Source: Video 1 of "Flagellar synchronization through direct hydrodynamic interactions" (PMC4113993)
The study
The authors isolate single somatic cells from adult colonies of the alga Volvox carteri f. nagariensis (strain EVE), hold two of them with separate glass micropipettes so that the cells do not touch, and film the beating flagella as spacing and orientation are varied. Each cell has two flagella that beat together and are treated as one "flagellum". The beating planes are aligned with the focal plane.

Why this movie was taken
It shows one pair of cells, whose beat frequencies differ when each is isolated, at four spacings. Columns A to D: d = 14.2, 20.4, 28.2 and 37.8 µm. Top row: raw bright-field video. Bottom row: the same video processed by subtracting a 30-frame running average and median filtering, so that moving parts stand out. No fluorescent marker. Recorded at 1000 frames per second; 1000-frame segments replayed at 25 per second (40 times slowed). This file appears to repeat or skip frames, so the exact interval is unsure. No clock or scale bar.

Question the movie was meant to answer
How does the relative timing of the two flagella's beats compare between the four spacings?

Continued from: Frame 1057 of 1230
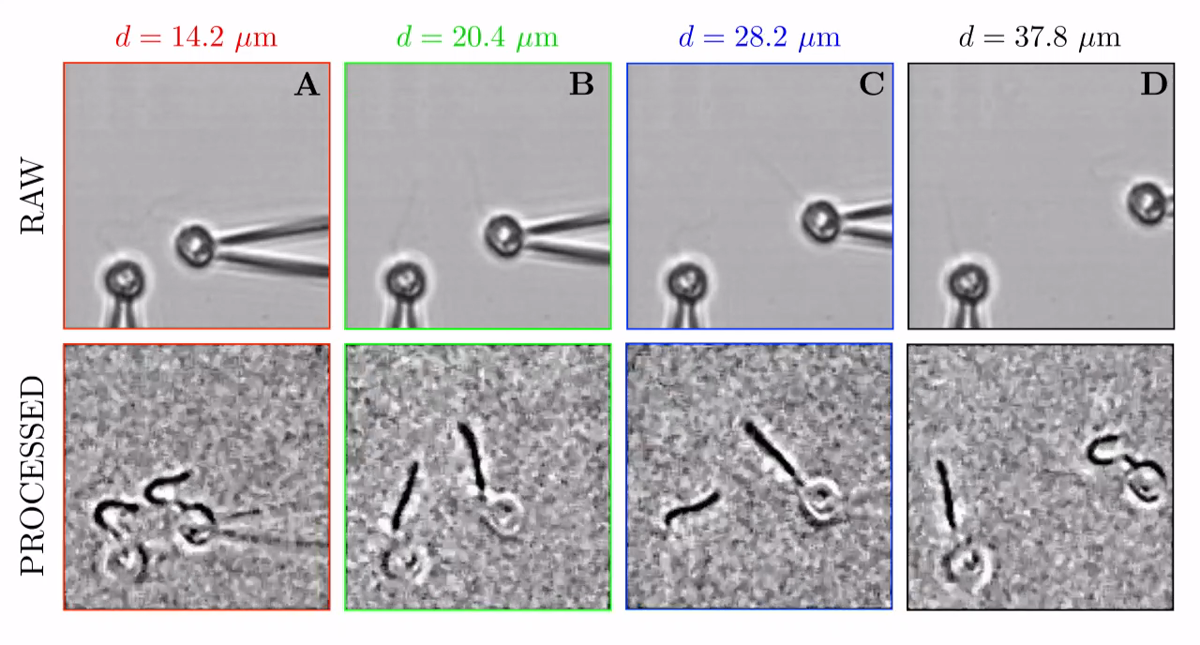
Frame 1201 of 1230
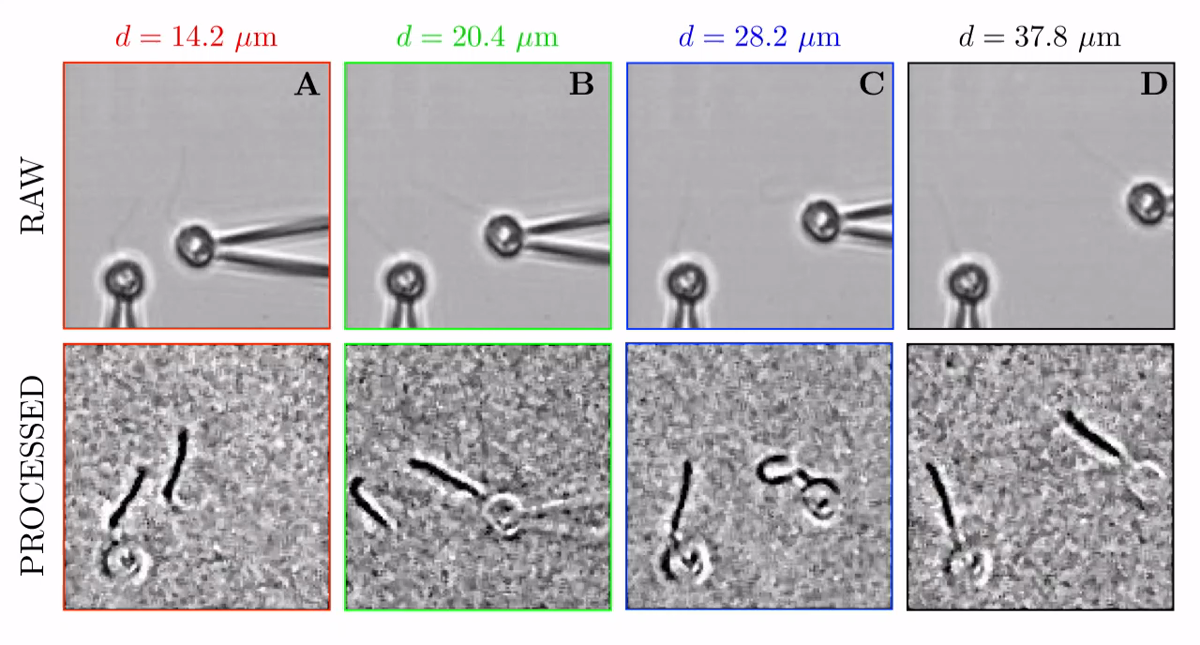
The two wide pairs go on slipping while flow coupling plausibly keeps the close pairs together, so synchrony fails with distance within this one movie. At 37.8 µm the left cell swept through its power stroke while its neighbour was hooked before; less than four beats later both sweep, form basal bends and curl almost together. That is a gain of about half a beat by the faster left cell, which completes a second lap. The rate is well above the average of about 6% of a beat per beat, but it follows a pause of several beats, so the drift is irregular and the mean mismatch need not be larger.

At 28.2 µm the cells are in nearly opposite strokes: the right flagellum is hooked while the left is upright. The left has gained past half a beat after a brief retreat, so its neighbour now appears to lead.

At 14.2 µm both cells still cycle together, the right bending slightly first. At 20.4 µm the right cell now bends and unrolls first, by about a tenth of a beat, so the small lead has changed hands without a slip. Such wandering around synchrony fits a noisy locked state.

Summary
Each Volvox cell's flagellar pair acts as one oscillator: dynein-driven bending gives an extended power stroke and a curled recovery. Because the cells do not touch and sit on separate pipettes, flow is the most plausible coupling, working against their intrinsic frequency mismatch. In the two close pairs each beat lasts about 39 frames, so both cells share one frequency of about 31 Hz if the file spans one recorded second. In the wide pairs they do not: about 32.3 Hz (left) against 30.4 Hz (right) at 28.2 µm, and 31.1 against 29.2 Hz at 37.8 µm, a mismatch of about 6%.

At 14.2 µm the cells sweep, bend and curl nearly together for about 30 beats, with the right cell about a tenth of a beat ahead. At 20.4 µm they stay within about a sixth of a beat, the small lead wandering from right to left (greatest near frame 690) and back. At 28.2 µm the left cell starts more than a quarter of a beat behind, draws level near frame 120, holds a lead of about an eighth to a quarter (frames 229–427), passes through opposite strokes near frame 515, returns near synchrony (826) and ends in opposite strokes (1201). At 37.8 µm it starts about an eighth ahead, stays near there for some eight beats, then drifts, lapping its neighbour once near frame 760 and again by frame 1201. The left cell gains nearly two beats in each wide pair.

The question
The flagella beat nearly in phase at 14.2 µm and stay close, with a small fluctuating offset and no slip, at 20.4 µm. At 28.2 and 37.8 µm the left cell runs ahead and their relative timing passes through every value. The movie answers this clearly as a near-versus-far contrast: at frame 826 both 14.2 µm flagella are hooked, and at 1201 both are sweeping, whereas the 28.2 µm pair goes from similar strokes at 826 to opposite ones at 1201, and the 37.8 µm pair from a large offset at 1057 to similar strokes at 1201. It does not separate 28.2 from 37.8 µm, which drift at almost the same mean rate, with only about two slips each. One pair for about a second cannot prove a hydrodynamic mechanism or fix the distance where locking fails.

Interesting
1. The wide pairs drift unevenly. At 28.2 µm the left cell gains about 0.05 of a beat per beat near synchrony but 0.12–0.15 near opposite strokes, and at 37.8 µm it is also slowest near synchrony. Weak coupling may slow the phase near a preferred, almost in-phase state. Confidence is low to moderate, because gain varies by about 0.07 from beat to beat and only about two slips are seen; longer recordings would show whether slips always pause at the same phase.

2. The right cell leads slightly at 14.2 µm although it is the slower one when the pair drifts, whereas the lead at 20.4 µm changes sign. Closeness may shift the preferred phase, since the flagella overlap in projection as their bends form; or the two cells' different waveforms may bias the zero by about 0.05 of a beat. Confidence is low; repeating the pair with positions exchanged would separate these.

3. Every cell body rocks once per beat, following its own flagella: in the wide pairs the left and right bodies rock at the two different beat frequencies. In the study's control movie, cells with flagella rock at their beat frequency but neighbours lacking flagella show no such rhythm. The rocking is therefore recoil from the cell's own flagellar force, with little or no push from the neighbour's flow. Confidence is high for the rhythm and its source; whether recoil affects timing would need stiffer holding of the cells.

